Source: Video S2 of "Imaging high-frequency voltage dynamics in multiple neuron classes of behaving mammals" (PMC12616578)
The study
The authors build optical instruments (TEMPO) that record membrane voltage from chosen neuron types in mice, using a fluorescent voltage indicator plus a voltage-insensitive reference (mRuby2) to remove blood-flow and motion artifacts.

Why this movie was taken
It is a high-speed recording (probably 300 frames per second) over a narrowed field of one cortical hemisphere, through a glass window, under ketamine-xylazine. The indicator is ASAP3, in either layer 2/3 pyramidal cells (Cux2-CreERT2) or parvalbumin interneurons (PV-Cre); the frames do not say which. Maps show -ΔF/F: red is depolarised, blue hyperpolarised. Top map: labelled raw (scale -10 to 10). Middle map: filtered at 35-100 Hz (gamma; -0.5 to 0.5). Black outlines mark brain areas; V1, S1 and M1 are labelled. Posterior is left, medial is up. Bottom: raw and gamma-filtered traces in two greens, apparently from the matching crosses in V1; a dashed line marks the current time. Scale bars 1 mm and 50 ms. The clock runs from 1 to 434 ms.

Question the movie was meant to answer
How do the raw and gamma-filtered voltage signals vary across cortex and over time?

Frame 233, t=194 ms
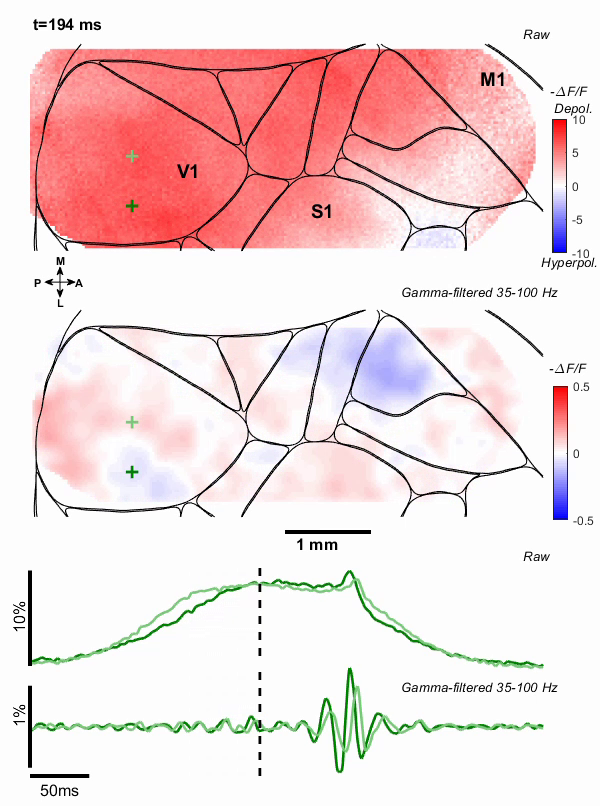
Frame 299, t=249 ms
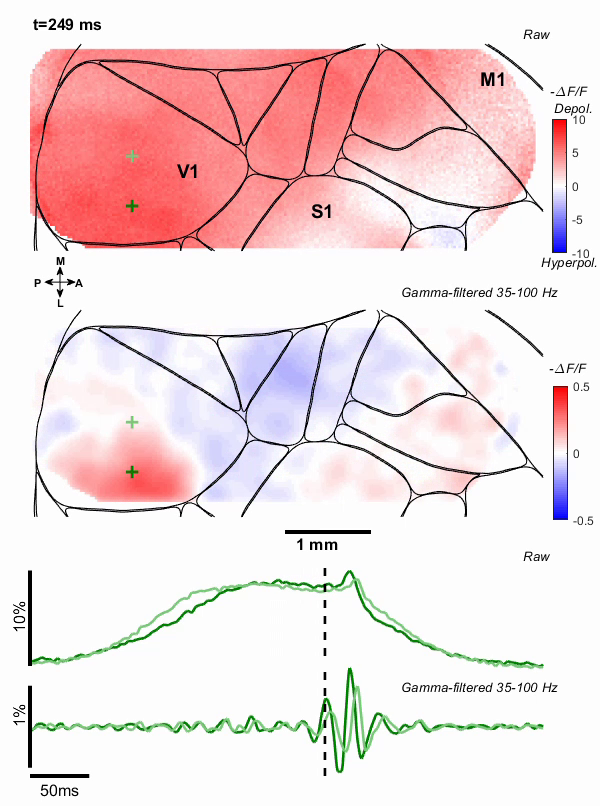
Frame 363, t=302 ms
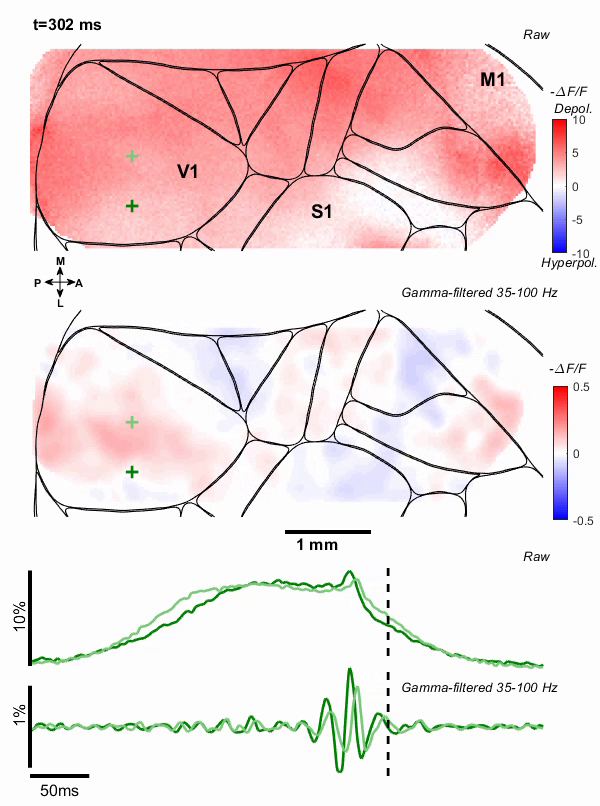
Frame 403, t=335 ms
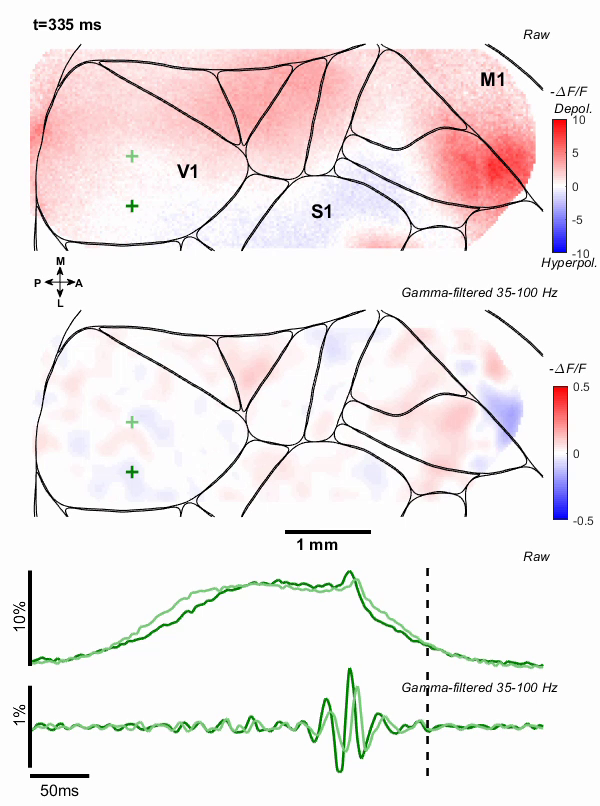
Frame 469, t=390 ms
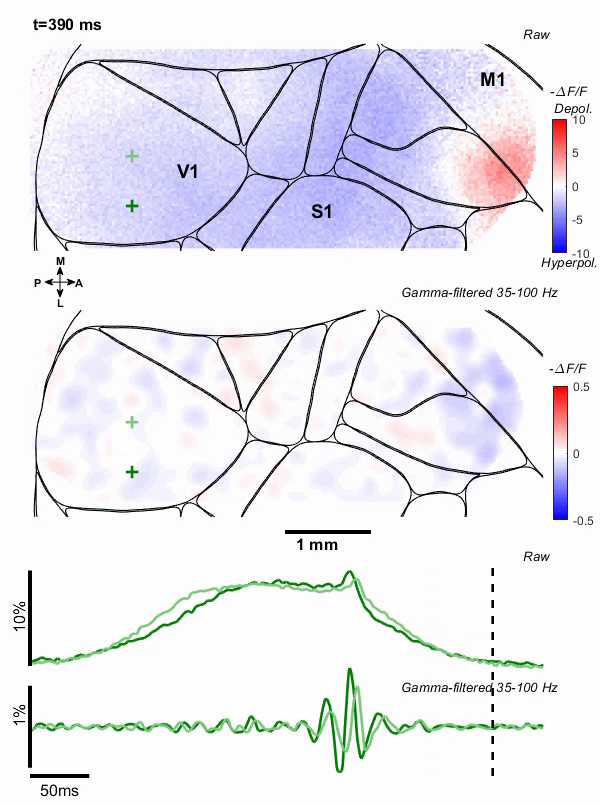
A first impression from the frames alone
A fast sharp depolarisation crosses V1 just before the up state collapses, against the direction of the slow wave. Seen: after a long plateau, a small ripple near 249 ms is followed by one larger peak near 270 ms. It appears at the lateral site 5-7 ms before the medial site. Repolarisation begins at once, also lateral first. The slow depolarisation had reached the medial site first and travelled about five times more slowly. Inference: the peak may be a synchronous volley that recruits enough inhibition to end the up state, rather than a rhythm maintaining it. In that case this gamma-band event would mark the exit from the state. Alternatives are a fresh input that happens to arrive as adaptation ends the state, or two outcomes of one common cause. This is a single episode.

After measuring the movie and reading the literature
Gamma wave at the end of an up state
In one recorded episode, a brief burst of fast activity sweeps across visual cortex just as its long active state begins to fall, but nearby cortex falls soon afterwards with little or no burst, so the burst is not needed for the shut-down and whether it speeds the first part cannot be told from one event.

The decisive test, aligning many up states to their ends, cannot be run here: there is one episode, no measure of inhibition and no stated cell type. Whether the fast event ends the up state is therefore untested.

Under ketamine-xylazine, cortex alternates between depolarised up states and silent down states. In this one up state, lateral V1 sits at 6.56% (SD 0.15), peaks at 7.86% at 271 ms and falls at once; the medial site peaks at 277 ms. A smaller bump about 20 ms earlier is also in the raw signal, though the filter enlarges it. Peak times in 115 blocks fit a wave at 145 mm/s, 68 degrees from anterior.

Two details need correcting. The slow wave runs anterior to posterior at 17 mm/s in 322 blocks, so the fast wave crosses it nearly at a right angle and does not oppose it. And the sharp drop is partial: where the transient is large, signal falls to 2.9% by 295 ms, then declines at about the pace of surrounding tissue.

That tissue is an internal control. All 379 posterior blocks pass half-fall, including about 130 with transient below 0.3%, so the peak is not required for exit. It may hasten the start: half-fall is at 302 ms where the transient is large and 334 ms where small, and after controlling for position larger transients go with an earlier 1% drop (p=0.008) and half-fall (p=0.005). The time to reach 1% is not related (p=0.27). These are smooth maps of one event, and the steep part includes the transient's own falling flank. Anterior cortex falls fairly abruptly at 383 ms without such a peak.

The authors already report the wave over hundreds of events: nested in delta peaks, lateral to medial, far faster than delta. Figure 4N event 1 very probably is this episode; event 2 has about three large cycles, against a single volley. Figure 4K shows weak-gamma up states that still end, and Figure 4L spreads gamma over much of the up state. Figures S3, S4 and S6 contain no alignment to the exit. Optogenetics shows interneurons can end up states, yet loss of GABA synthesis in PV cells shortens them.

Verdict: a sound observation already plotted by the authors; left as new is only an untested idea about local hastening.

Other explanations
(a) The volley recruits inhibition that starts the local exit. 0.15. For: timing; earlier and steeper first phase where it is largest, beyond position. Against: about 130 of 379 posterior blocks exit with transient <0.3%; time to reach 1% is not predicted (p=0.27); anterior cortex goes from a flat plateau to -0.18%/ms at 383 ms with no such peak. Mechanism untested.
(b) A common cause (input, or late loss of stability) gives both peak and exit. 0.15. For: faint humps in medial cortex and trunk S1 shortly before their falls. Nothing decisive against; not separable from (a) here.
(c) Filter or display artefact. <0.03. The peak is in the raw map. Side-lobes inflate the ripple, and the lateral gamma peak height is clipped by the colour scale (98% of pixels).
(d) Motion or blood flow. 0.02. The movie is unmixed against a reference; a 10-15 ms travelling event is not expected from blood flow (established knowledge).

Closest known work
Nearest: PMC12616578 (source; text passages and Figures 2, 4, S3, S4, S6 opened): same wave and very probably the same event, plotted and measured; only the exit reading is not discussed.
PMC5444901 (opened, passages): PV and SST cells control up-to-down transitions; inhibiting them prolongs up states. It cites paired cat recordings (Lemieux 2015) with inhibitory bursts before the down state, and others finding no late rise in inhibition. Same proposed mechanism; no travelling gamma wave.
PMC5340880 (opened, passages): nested gamma peaks early in dorsal, later in ventral rat prefrontal cortex; other area and anaesthetic.
PMC4315041 (opened, passages): loss of GABA synthesis in PV cells shortens up states under ketamine, which the authors read as PV cells maintaining them; cuts against a simple inhibitory stop.
PMC7984206, PMC13735391: search abstracts only.
Left as new: only the untested suggestion that the gamma wave sets where and how sharply the fall starts.

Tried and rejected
First decoding mask removed every pixel (fixed). Ringing as sole cause of the ripple: rejected. Opposite propagation: rejected by plane fits. Position-controlled map-shift test: mixed result, two measures for hastening and one not (a first run failed on missing values). The anterior 'transient' is the onset of a second slow depolarisation. Repeat in MMC1 and MMC3: not possible. Ten searches returned no title or opening about a travelling gamma wave marking up-state exit; paywalled work not reachable.

